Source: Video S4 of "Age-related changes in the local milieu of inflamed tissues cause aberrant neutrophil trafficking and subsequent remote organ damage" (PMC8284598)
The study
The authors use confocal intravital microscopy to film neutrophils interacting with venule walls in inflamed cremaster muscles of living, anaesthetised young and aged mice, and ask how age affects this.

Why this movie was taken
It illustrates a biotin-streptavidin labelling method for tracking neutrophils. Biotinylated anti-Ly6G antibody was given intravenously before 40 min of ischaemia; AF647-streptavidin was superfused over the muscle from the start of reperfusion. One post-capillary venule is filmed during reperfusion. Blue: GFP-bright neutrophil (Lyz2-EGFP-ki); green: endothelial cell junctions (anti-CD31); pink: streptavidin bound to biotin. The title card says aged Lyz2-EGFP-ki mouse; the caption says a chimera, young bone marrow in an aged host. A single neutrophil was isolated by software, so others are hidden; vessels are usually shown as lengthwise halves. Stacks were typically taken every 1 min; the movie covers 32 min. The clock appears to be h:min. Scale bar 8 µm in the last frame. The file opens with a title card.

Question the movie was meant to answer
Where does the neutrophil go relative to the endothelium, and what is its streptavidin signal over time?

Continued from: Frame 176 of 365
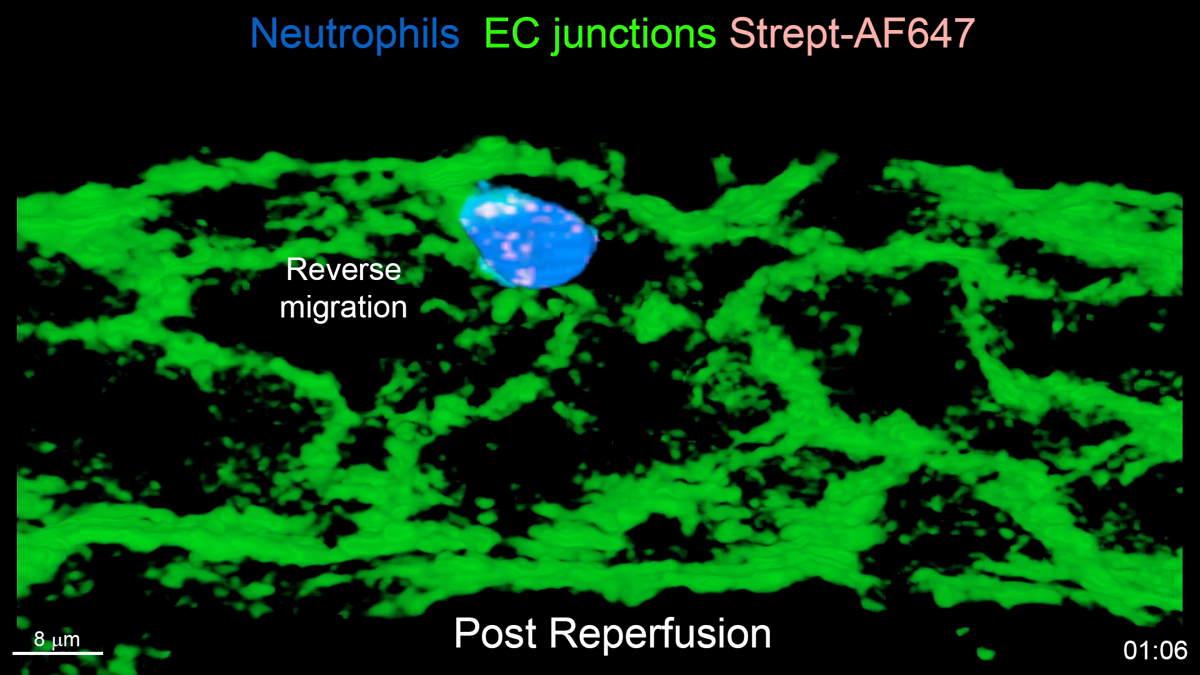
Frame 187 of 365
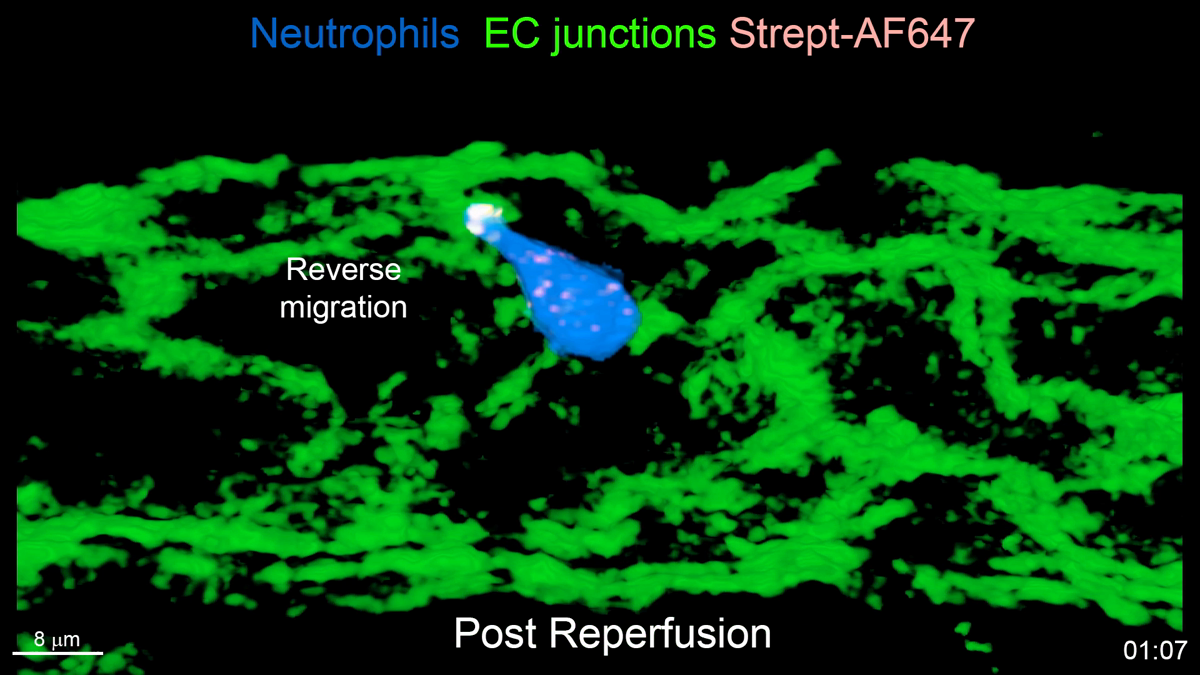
The neutrophil now commits to moving toward the lumen, drawing its body away from the wall site while its rear stays attached. Between 1:06 and 1:07 it goes from a compact cell about 13 µm across to a teardrop about 19 µm long. Its broad front advances roughly 7 µm toward the vessel's midline, while a neck 2 to 3 µm wide leads back to a tail beside the CD31 arch. The tail is probably a uropod still gripped in the wall, stretched as the front pulls ahead. The body covers CD31 fragments rather than being crossed by them, which supports a luminal position more strongly than before, although no pore can be seen around the neck.

Streptavidin already caps the outer end at 1:06, as the rear starts to narrow, and by 1:07 the cap is intense on the tail, with only small spots on the body. Clustered Ly6G has probably been swept and packed into the uropod, though a tail still in the wall could also bind new streptavidin from the tissue side.

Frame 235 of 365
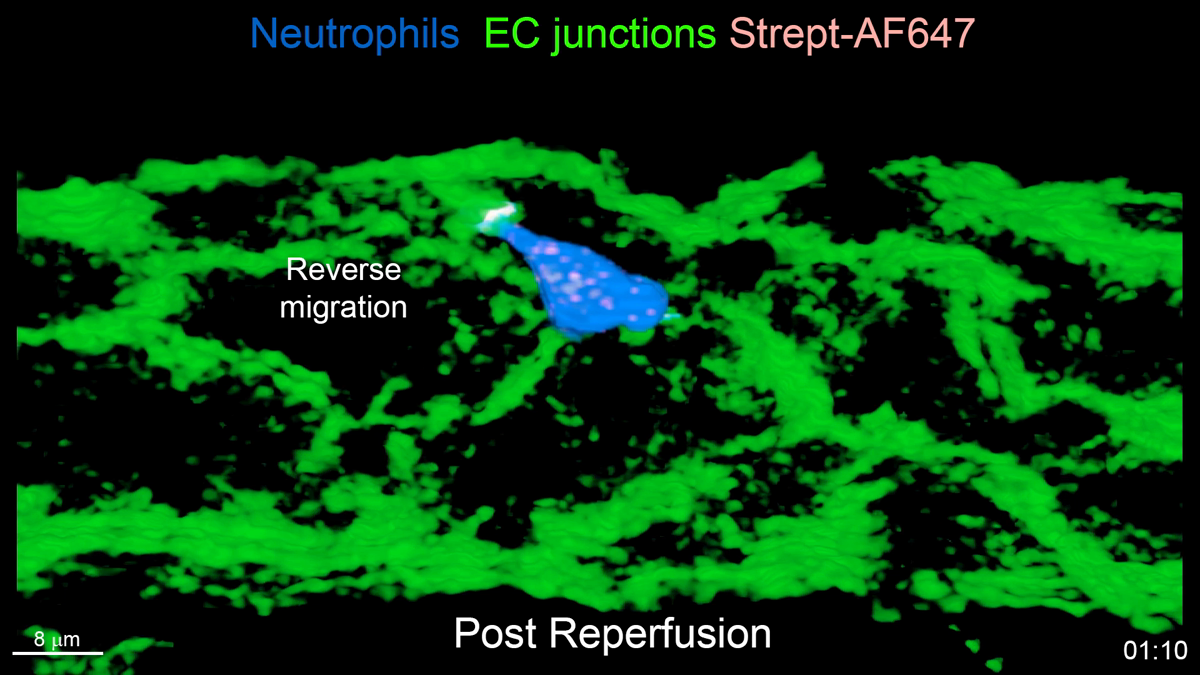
The neutrophil remains tethered by its tail while its free front reorients, so release from the exit site has not happened yet. By 1:10 the narrow neck, about 2 µm wide, still leads back to the same site by the CD31 arch. The broad front has drawn back about 2 µm from the midline while a blunt lobe pushes roughly 3 µm along the vessel. The cell therefore stays about 19 µm long but turns from crossing the vessel toward following it. Actin is probably building a new front while adhesion or a tight gap holds the uropod. The tail shifts by only about 1 µm, and nearby CD31 accounts for roughly half of that. The picture is identical at 1:07 and 1:09, probably one held time point, so the speed is uncertain and the hold is not evidence of a stall.

Streptavidin still caps the tail, but the cap is smaller and hazed by CD31, while spots on the body are about as many as before. Part of the tail has probably slipped behind the junction; loss of label is not shown.

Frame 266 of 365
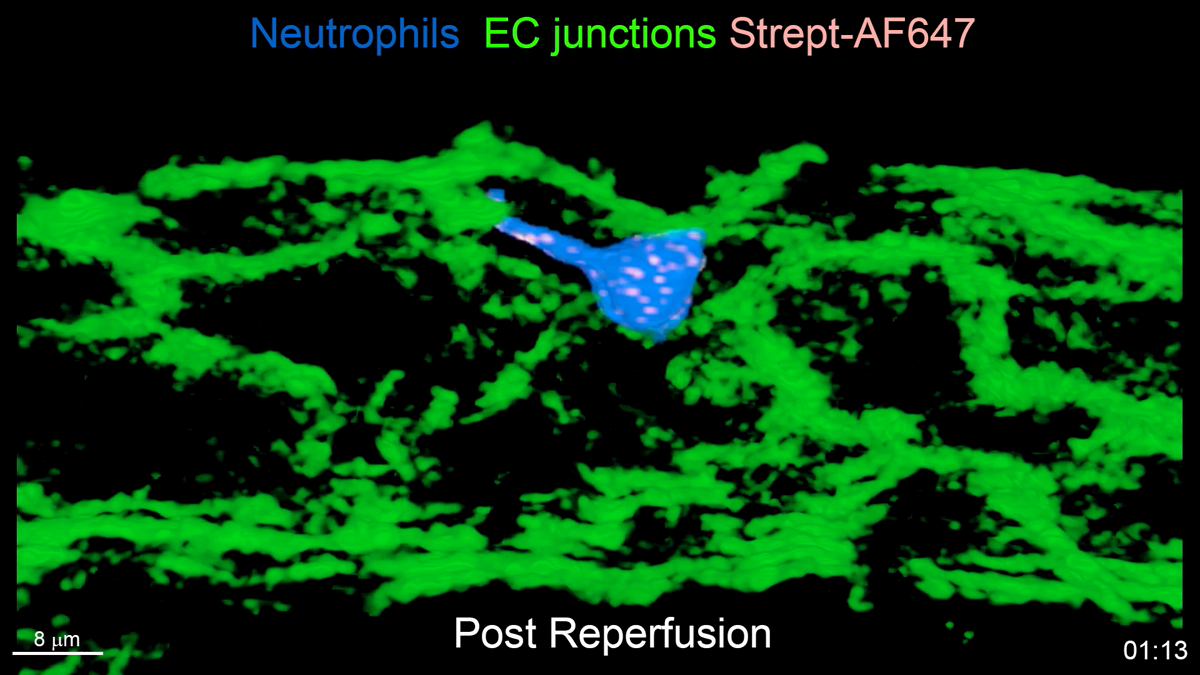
The neutrophil moves its body along the vessel while a long tail still ties it to the exit site. It first shortens into an oval at 1:11 and broadens by 1:12. By the later 1:13 view its far edge has advanced about 6 µm from the 1:11 position, leaving a tail roughly 9 µm long and 2 µm wide. A CD31 strand separates this tail from a small piece of cell beyond it, at 1:12 and again in the later 1:13 view, so the uropod probably still passes under or through the junction while the body lies luminally. The tail is absent in the first 1:13 view, then returns, so it was probably hidden or undersampled rather than released. "Reverse migration" is no longer displayed, yet detachment looks incomplete.

The streptavidin cap brightens again at 1:11 but is lost from view by 1:12, leaving a pale fleck on the piece beyond the strand and many spots on the body; by the later 1:13 view spots also line the tail. The junctional strand now lies where the cap was, so it may simply hide it; Ly6G clusters may also have dispersed forward, and shedding is possible, but no separate labelled fragment is visible. The body clearly remains marked.

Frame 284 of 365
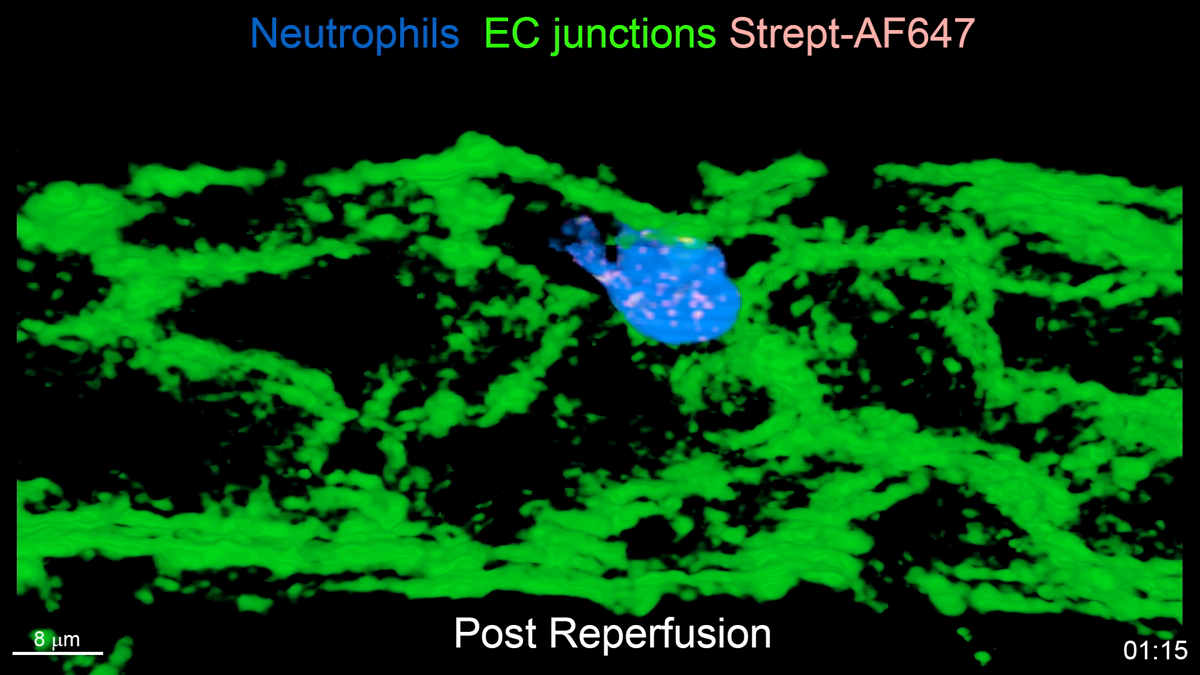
The neutrophil is finally freeing its rear from the exit site, the step needed to complete reverse TEM. At 1:14 the small piece beyond the CD31 strand is gone, and the 9 µm tail ends just inside it. By 1:15 the tail has shortened to a dim, ragged, forked stub whose tip lies about 5 µm from that site, while the rounder body has crept only 2 to 3 µm along the vessel. Myosin contraction and loss of integrin adhesion probably pull the uropod in. The tail has vanished and returned before, and dim GFP could hide a thin tether, so detachment is likely rather than proven. The body keeps close to the wall, with CD31 overlapping one edge, suggesting it will crawl rather than be swept away.

Streptavidin remains on both tail and body. A few larger patches at 1:14 become many fine spots at 1:15, probably rearranged Ly6G clusters or a changed view; the mark is clearly retained.

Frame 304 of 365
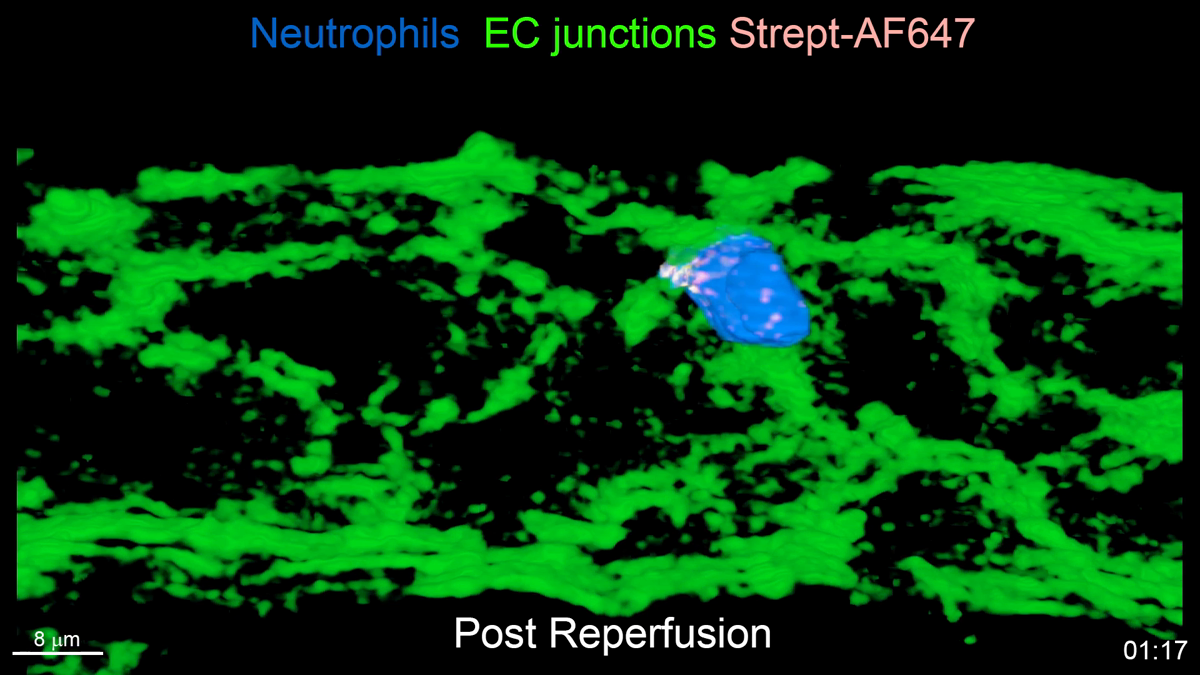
The neutrophil has let go of its exit site and now crawls along the venule wall, most likely on the luminal face. By 1:16 the tail is gone and the cell is compact, about 10 µm across. By 1:17 it is a wedge about 14 µm long, its broad front roughly 6 µm farther along the vessel than at 1:15 and its narrow rear following. The absence of a tail at both times strengthens the case for detachment. A pace of about 3 µm/min is far slower than blood flow, so adhesion, probably through β2 integrins, still holds the cell. The body covers CD31 strands, as expected in the lumen, though one strand overlaps its outer edge.

Streptavidin is retained and gathers into a dense cap at the new rear by 1:17, well away from the exit site. This favours uropod sorting of clustered Ly6G over fresh labelling there. The smooth, label-poor front may partly be a rendered cut surface.

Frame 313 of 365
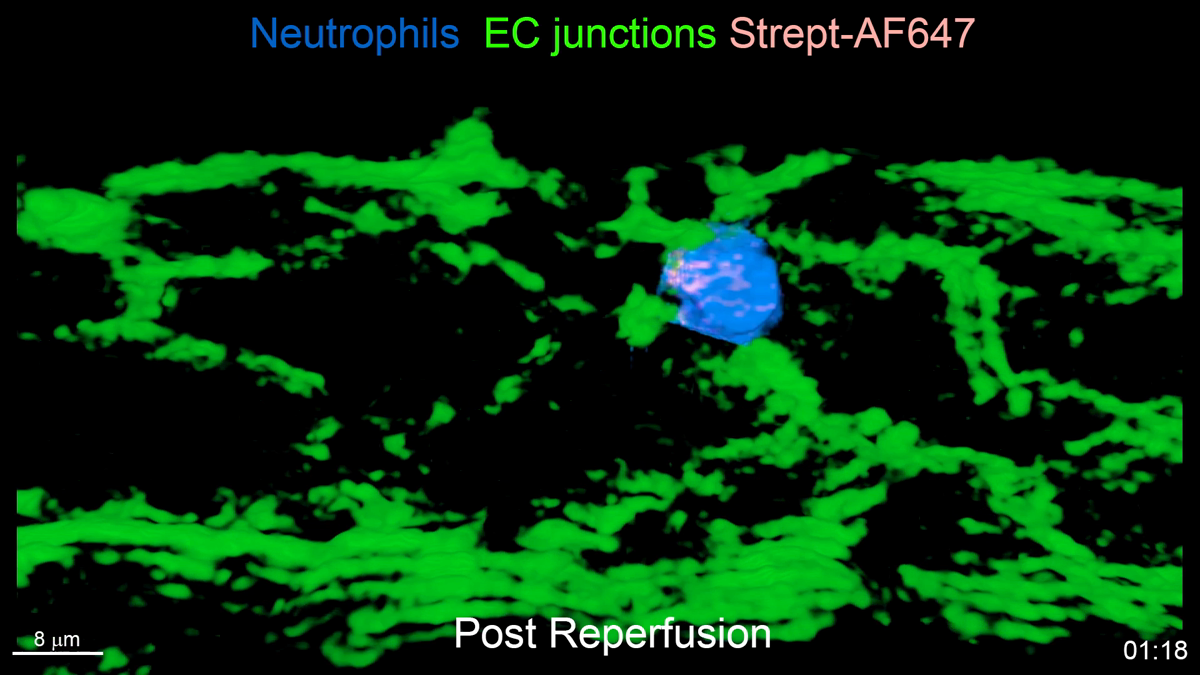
The neutrophil pauses its crawl and rounds up without losing its hold on the wall. By 1:18 its front has drawn back about 2 to 3 µm and its narrow rear has broadened into a blunt side at nearly the same place, turning the wedge into a compact body about 11 µm across. Myosin contraction has probably outweighed actin-driven extension at the front while integrins keep the cell adherent, so the advance in my last note was not yet sustained crawling. No tail reappears toward the exit site, which further supports detachment. CD31 fragments touch or overlap the rear and outer edge but most of the body is uncovered, which fits a luminal position without proving it.

The dense streptavidin cap gives way to streaks and patches reaching across the body, still richest on the rear side. Clusters of Ly6G probably spread as polarity relaxed, or the cell turned; the mark is retained.

CD31 thins along the whole venule at once, more likely a depth or rendering shift than junction opening.

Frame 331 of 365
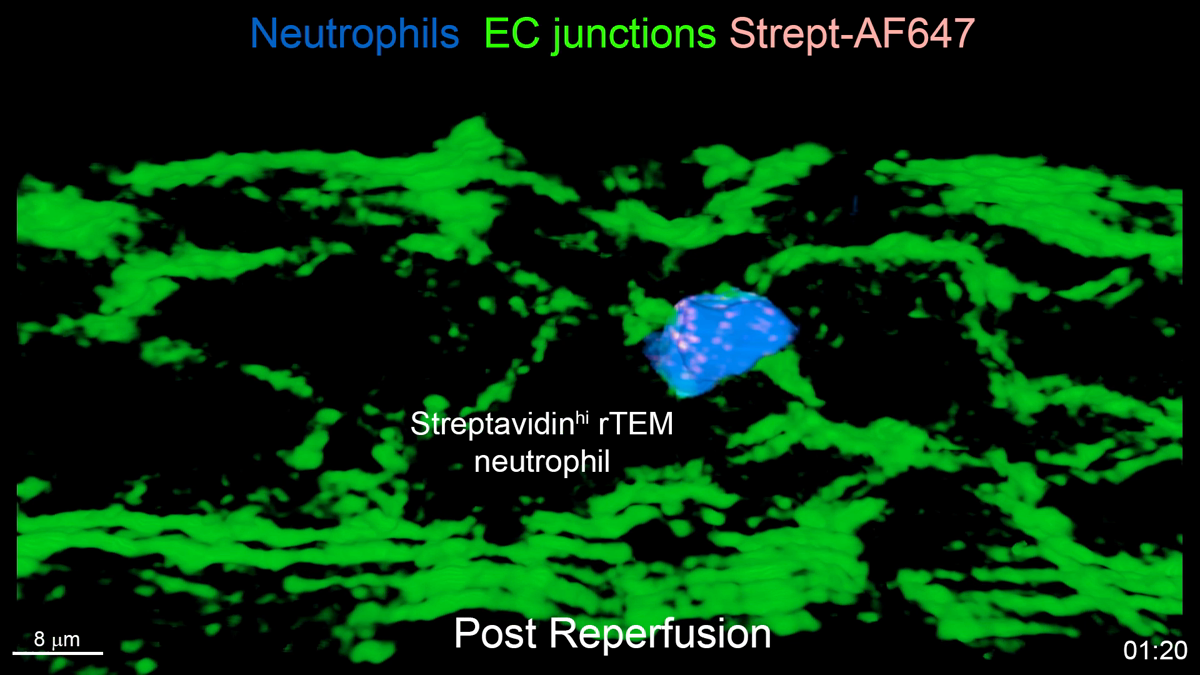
The neutrophil resumes crawling after its pause, now across the wall toward the vessel's midline rather than along it. Its body shifts about 2 µm by 1:19 and roughly 3 µm more by 1:20, while nearby CD31 moves much less, so the cell itself is travelling. At 1:19 a ragged, streptavidin-rich corner trails beside the outer CD31 strand. By 1:20 it has drawn in, leaving a wedge about 14 µm long with a tapered end pointing along the vessel. Actin has probably rebuilt a front while myosin retracts the rear. The slow pace still implies adhesion to the endothelium.

The authors now call it a "Streptavidin^hi rTEM neutrophil", which supports a luminal position. The dense patch at the trailing corner breaks into separate spots, richest toward one side, probably as Ly6G clusters redistribute or the cell turns. The mark has clearly outlasted exit from the wall, although "high" cannot be judged here because other neutrophils are hidden.

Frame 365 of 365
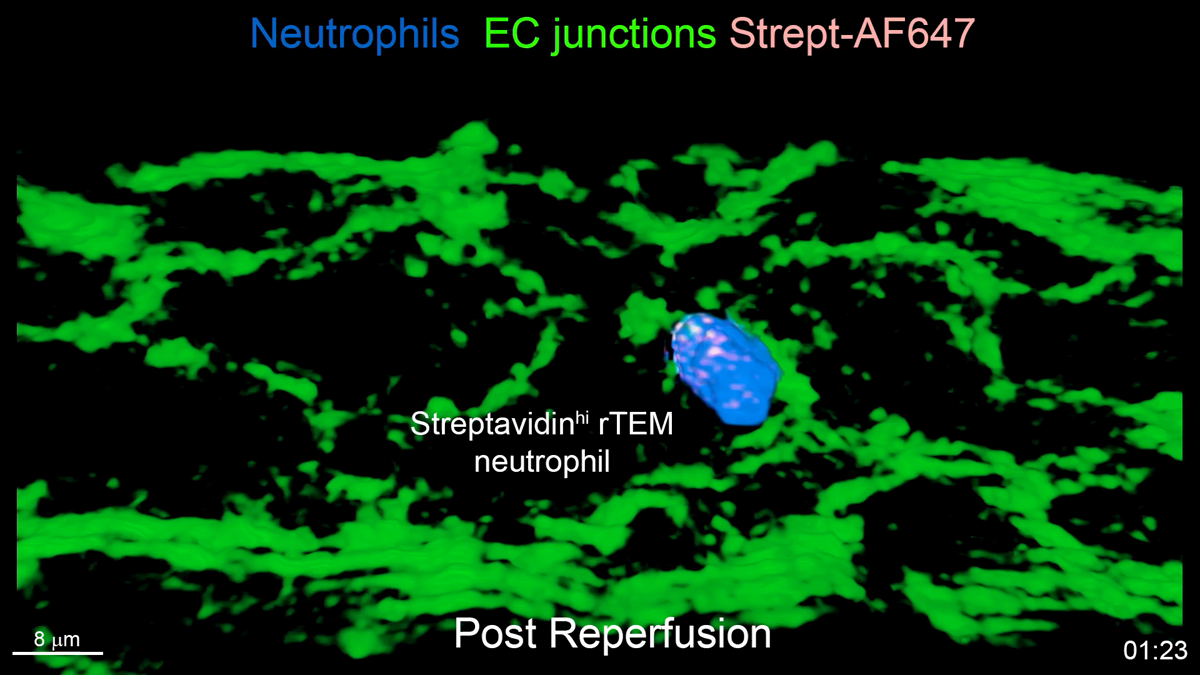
The neutrophil turns its front across the vessel and draws in its sides, ending the movie clear of the junctional strands that once held it but still attached to the wall, most likely luminally. By 1:21 the wedge pointing along the vessel has become an oblique oval about 12 µm long. Its blunt end reaches roughly 2 µm farther toward the midline, while the old corner and tapered tip have each pulled back about 2 µm, probably as actin builds a new front and myosin retracts the rest. Cell and CD31 are then identical through 1:23, suggesting a held time point, so this is not evidence of a pause.

Streptavidin clusters stay densest at the outer, trailing end and sparse at the new front, matching the earlier rearward sorting of Ly6G.

Overall, the neutrophil moved from a site where CD31 overlapped it to one on the vessel-interior side, streptavidin-marked throughout; the authors' labels and the loss of CD31 overlap both read this as return to the lumen, although no side view confirms it. Its original labelling and any return to flowing blood were not seen, and one cell cannot show an effect of age.

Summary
In an inflamed venule, neutrophils crawl, adhere and squeeze through an endothelium sealed at CD31-rich junctions, and some return to the blood side. Biotinylated anti-Ly6G marks them from the blood and streptavidin reaches them from the tissue, so a returning cell can carry a record of its visit to the wall.

This neutrophil was already marked and at the wall at 51 min. Until about 1:00 it probed beneath the endothelium, repeatedly extending and withdrawing lobes, with little net travel. At 1:01 to 1:02 it came away from the junctional strand toward the vessel interior, touched it again at 1:04 as the authors' label changed to "Reverse migration", and rounded up by 1:06. From 1:07 its body moved away, first toward the midline and then along the vessel, while a thin tail stayed at the exit site. The tail drew in between 1:14 and 1:16. The cell then moved slowly over the wall, most likely on its luminal face, until the last new view at 1:21. Actin protrusion, myosin contraction and integrin adhesion probably drove these steps, but none was imaged.

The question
Partly answered. The neutrophil goes from beneath the endothelium back toward the lumen. It is labelled "Sub-EC" and overlapped by junctional CD31 (frames 97 and 113), separates from the strand (158), gathers at the wall (176), pulls away on a tail (187 to 266), frees it (284 to 304) and ends largely uncovered by CD31 (331 and 365). CD31 signal blends with 12 to 29% of the visible cell through most of the "Sub-EC" period, but with at most 7% in nearly every view from 1:01. Its body therefore seems to begin emerging about 3 min before the label changes. No pore or side view is shown, so the crossing itself is inferred.

Streptavidin is visible from frame 65 to the end. Its displayed amount on the cell rises and falls several-fold from view to view, with no lasting gain or loss. That fits clusters moving and turning out of view, but a rendered surface cannot give the true total. The initial labelling was not seen, and "high" cannot be judged without other neutrophils.

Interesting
1. The front led while the tail stayed at the exit site for about 6 to 7 min (1:07 to 1:14). Releasing the rear may therefore be the slow step in reverse TEM. In the authors' companion movie of an IL-1β-inflamed venule, a neutrophil likewise kept its base at the junction for about 20 min with its body bulging into the lumen. In outward migration, CD31 signalling helps the neutrophil uropod detach from the vessel wall (PMC10431918). I am fairly sure of the tether but unsure of its cause. Test: image more cells in side view with labelled basement membrane, and block β2 integrins, CD31 signalling or myosin once the body has emerged.

2. Streptavidin often gathered at the tail or trailing end and spread when the cell rounded up. Cross-linked Ly6G probably follows membrane flow; in other work, flotillin membrane domains also gather in the neutrophil uropod (PMC2671458). I am moderately sure, since rotation or rendering could mimic this. Cross-linking Ly6G might itself affect behaviour. Test: compare with monovalent Fab and streptavidin, or a photoconvertible reporter without antibody.

3. After detaching, the neutrophil stayed on the wall for at least about 5 min (1:16 to 1:21; the final views are held). It may remain adhesive or try to re-enter. I am fairly sure it stayed, but its fate is unknown. Test: film longer with a flow tracer, and compare with neutrophils that never left the lumen.

